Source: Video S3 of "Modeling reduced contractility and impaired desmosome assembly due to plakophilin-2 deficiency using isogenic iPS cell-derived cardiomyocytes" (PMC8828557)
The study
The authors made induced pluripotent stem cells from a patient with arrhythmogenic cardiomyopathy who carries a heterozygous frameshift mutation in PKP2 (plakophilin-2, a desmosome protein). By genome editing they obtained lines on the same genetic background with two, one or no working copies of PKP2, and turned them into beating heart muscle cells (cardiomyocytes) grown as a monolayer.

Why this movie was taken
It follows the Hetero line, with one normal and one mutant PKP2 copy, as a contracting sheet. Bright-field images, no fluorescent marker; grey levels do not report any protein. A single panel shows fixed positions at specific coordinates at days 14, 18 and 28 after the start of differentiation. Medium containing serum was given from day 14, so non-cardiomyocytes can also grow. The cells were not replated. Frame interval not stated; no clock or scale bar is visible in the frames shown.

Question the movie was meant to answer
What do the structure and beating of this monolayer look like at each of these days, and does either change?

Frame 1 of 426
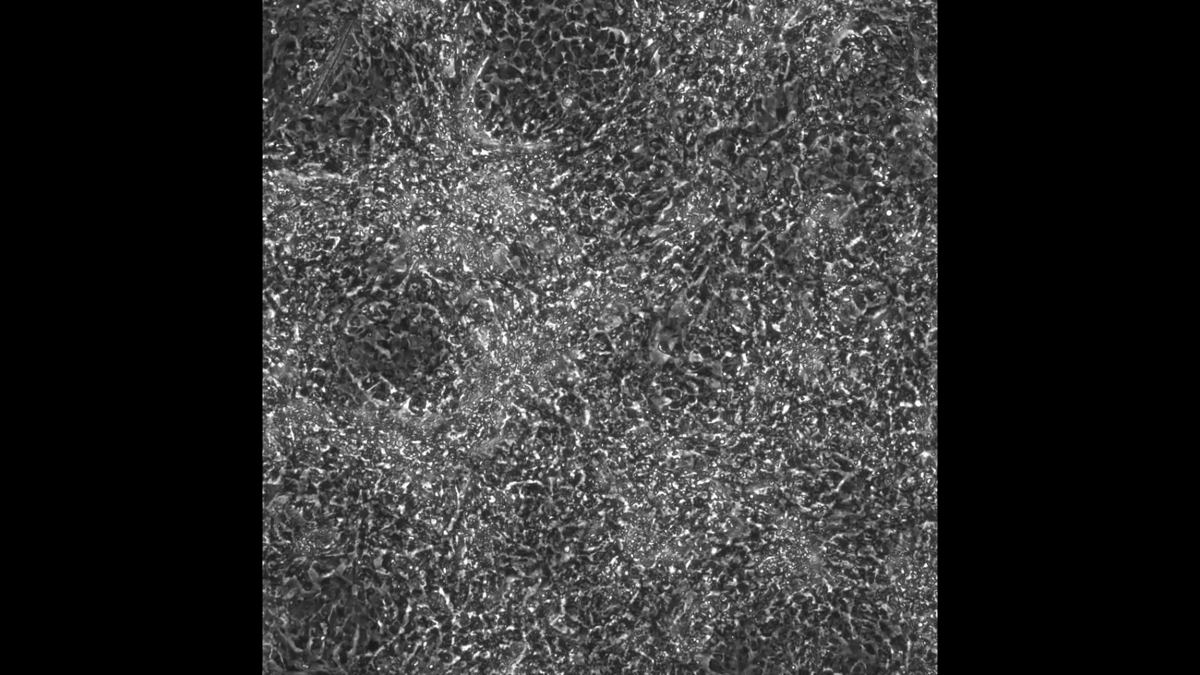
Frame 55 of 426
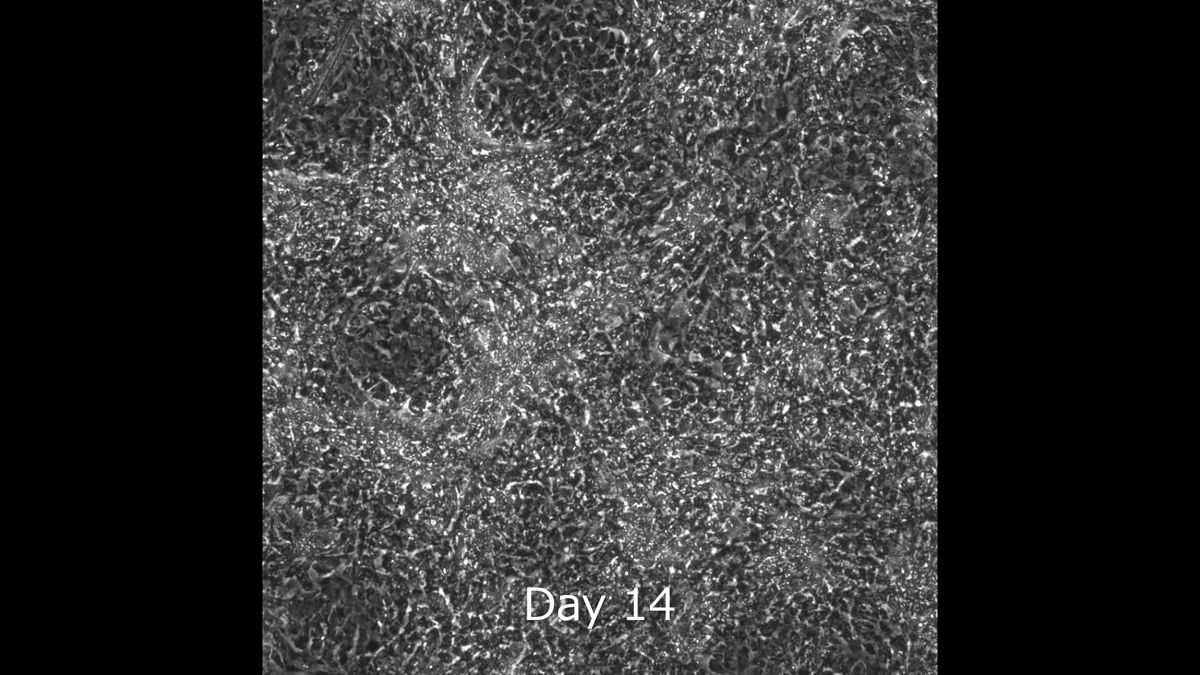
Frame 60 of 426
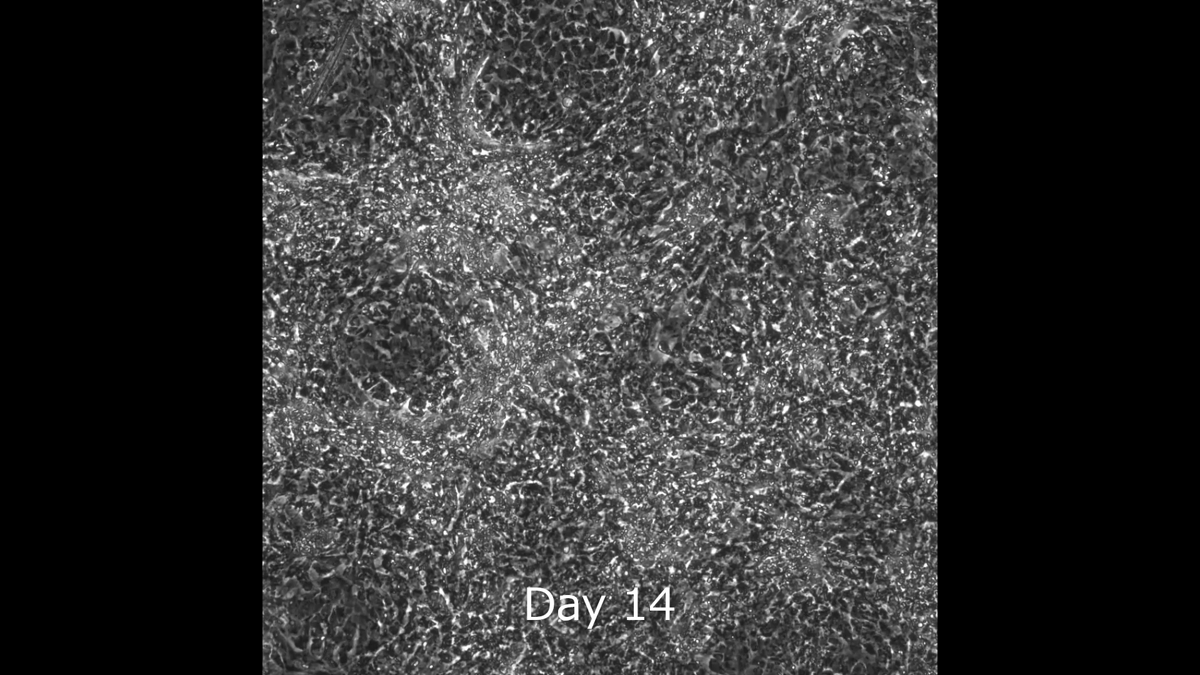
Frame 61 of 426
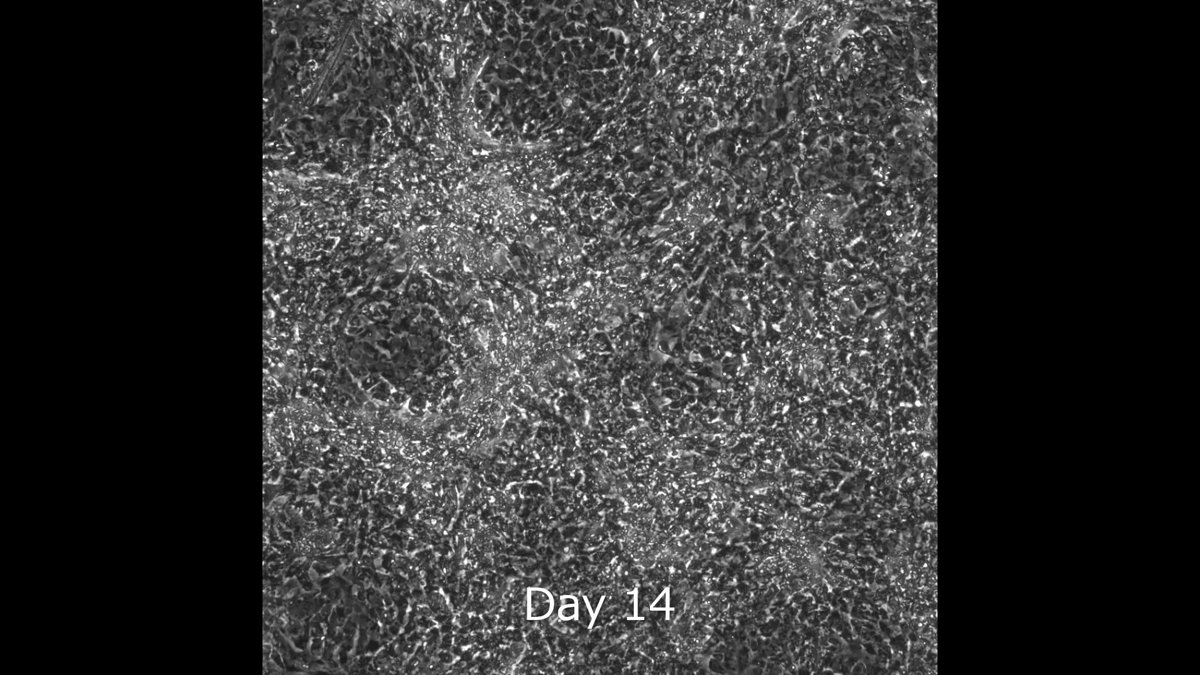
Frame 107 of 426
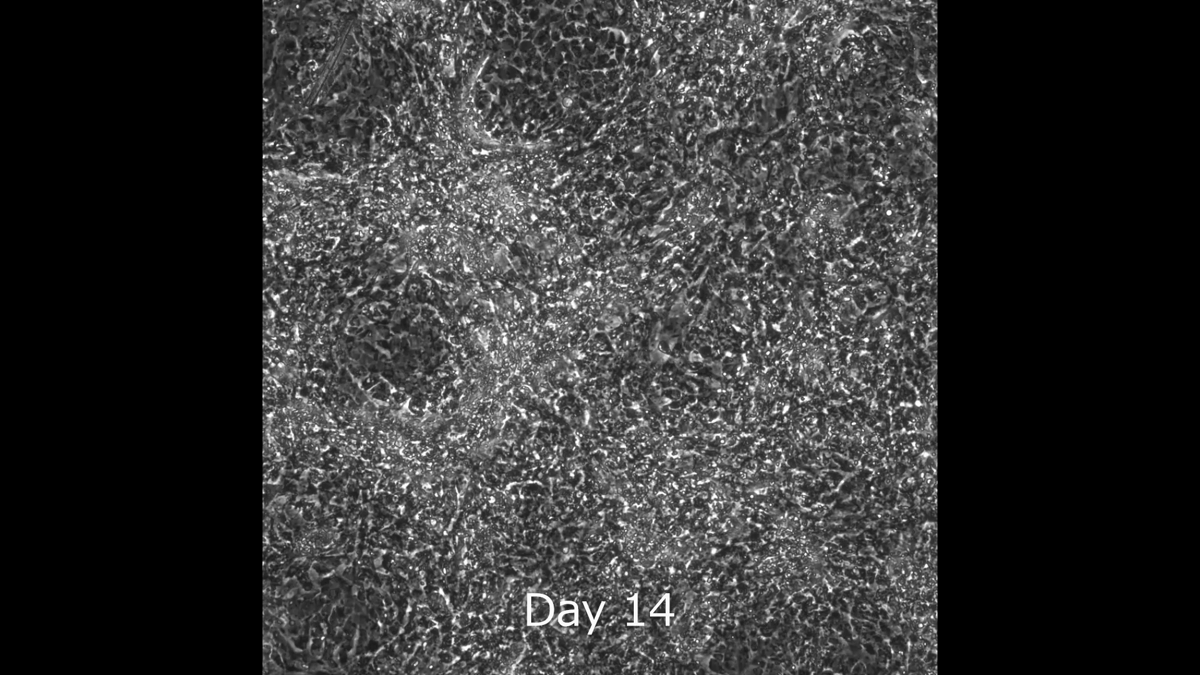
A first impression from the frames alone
A persistent straight feature turns by nearly 60 degrees over two weeks, suggesting local tissue rotation. Seen: a straight feature of about the same length lies steeply at day 14 (about 60 degrees from level), at about 18 degrees in frame 123 and at about 3 degrees in frame 275, and its position also shifts. Within each day it keeps its angle through the beats. Inference: if it is a fibre or matrix bundle held in the sheet, the surrounding cells turned it the same way in both intervals. Slow collective rotation of a contractile, aligning layer could do this, with the beats acting as a repeated small asymmetric pull. The flat patch beside it fills over the same period, so inward flow with shear is another route. If it is a scratch or fibre fixed to the dish, the dish was simply replaced at another angle. Identity across the days is likely but not proven.

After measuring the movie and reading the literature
A stuck rod turns in a heart-cell sheet
In one film, a stiff sliver about 0.15 mm long that moves with a sheet of beating human heart cells turned about 56 degrees in two weeks without the dish being turned, but whether the cells turned it or it was knocked round during feeding is not shown.

What turned the rod is not known: there are no images between the three days, none around the medium changes, and individual cells can not be matched from day to day. What follows concerns one rod in one well.

Near the upper left corner of this PKP2-heterozygous heart-cell sheet lies a straight, double-edged rod, about 150 by 12 µm, plain to see on 3 of 3 days. Its length stays at 94-97 pixels while its angle falls from 61 to 21 to 5 degrees. Both turns are clockwise on screen, the first about 40 degrees in four days, the second about 16 in ten.

The dish was not simply put back at another angle. Coarse density patterns match best at zero rotation between days 14 and 18 in 3 of 3 films, with a method that recovers a synthetic 40 degree turn. Days 18-28 can not be registered, but the cells were in 6- or 12-well plates at fixed X-Y positions. Nor is the rod a mark in the plastic: on days 18 and 28 it swings with the tissue beside it (correlation 0.92-0.99), while a static rod pasted into the same frames reads zero. On day 14 there is too little motion to tell.

So the rod is attached to the layer. Did the layer turn it? The surrounding tissue, rod masked, prefers a 40 degree turn to none at one scale, more strongly than all but 1-3 of 75 other places measured with the same mask. Yet 12-14 of those 75 match as well at 40 degrees, the larger disc fits best at -40, fine texture gives no support, and days 18-28 show nothing. That is a hint only. Local remodelling remains my preferred account, narrowly. Debris shifted when albumin medium was exchanged for serum medium at day 14 is a serious rival, and two turns in the same direction have an even chance of being luck.

A ratchet driven by beats is disfavoured, as the faster turn began where day 14 beating was among the weakest in the field. Simple alignment with neighbours is not consistent: the closest cells agree with the rod on two days but not the third.

Fig. 2B shows the same fields without comment and Fig. S3 plots only beating and cell type. Rods carried by an active protein film and swirling fibroblasts are known. No similar rod was seen in the corrected or null films, but my rod finders failed their own check. Nothing here bears on PKP2. Daily images with beads in the sheet, before and after feeding, would decide.

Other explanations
1) Debris adhering to the sheet but re-set by medium changes, no tissue rotation: about 35%. For: albumin medium was exchanged for 10% FBS medium at day 14, just at the start of the larger turn; debris stuck on top also follows beats; co-rotation evidence is weak; two same-sign turns have a one in two chance. Against: it stays within about 60 px (90 µm) over 14 days. Not tested. 2) Different objects on different days: about 7%. For: right end tapers on day 14, not on day 18. Against: same length, width, double edge; one such rod in the area. 3) Mark in the plastic with dish re-set at another angle: about 2%. Against: moves with beats on 2 of 2 testable days, field at 0 deg days 14-18, well plates; for days 18-28 image registration is silent. 4) Editing or optical artefact: about 1%.

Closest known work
Nearest opened: PMC13044720 (abstract and part of introduction): passive rods carried and turned by an active nematic protein film, parallel to its director. Same: rod as passive probe of a moving layer. Differs: no cells, and here no clear following of the director. PMC7719137 (opened in part): confluent skin fibroblasts form swirling patterns; no rod, no beating. Abstract only: PMC6131553 (serum re-stimulation starts long-range motion in confluent keratinocytes), PMC4686989 (model of coherent rotation in confined epithelium), both a check. Searches for heart-cell sheets gave no match. Left as new: a single rod turning in a beating iPSC-cardiomyocyte sheet, cause unknown.

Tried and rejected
Fine whole-field registration: no match at any angle though the control works. Two rod finders: both failed on the known rod. First null for co-rotation used unclipped discs and a different step; replaced by matched masks over three films, which weakened the claim. Optical-flow beat test replaced by masked gradient fit since smoothing leaks. Local director as driver: inconsistent. First multi-scale registration ended without output.

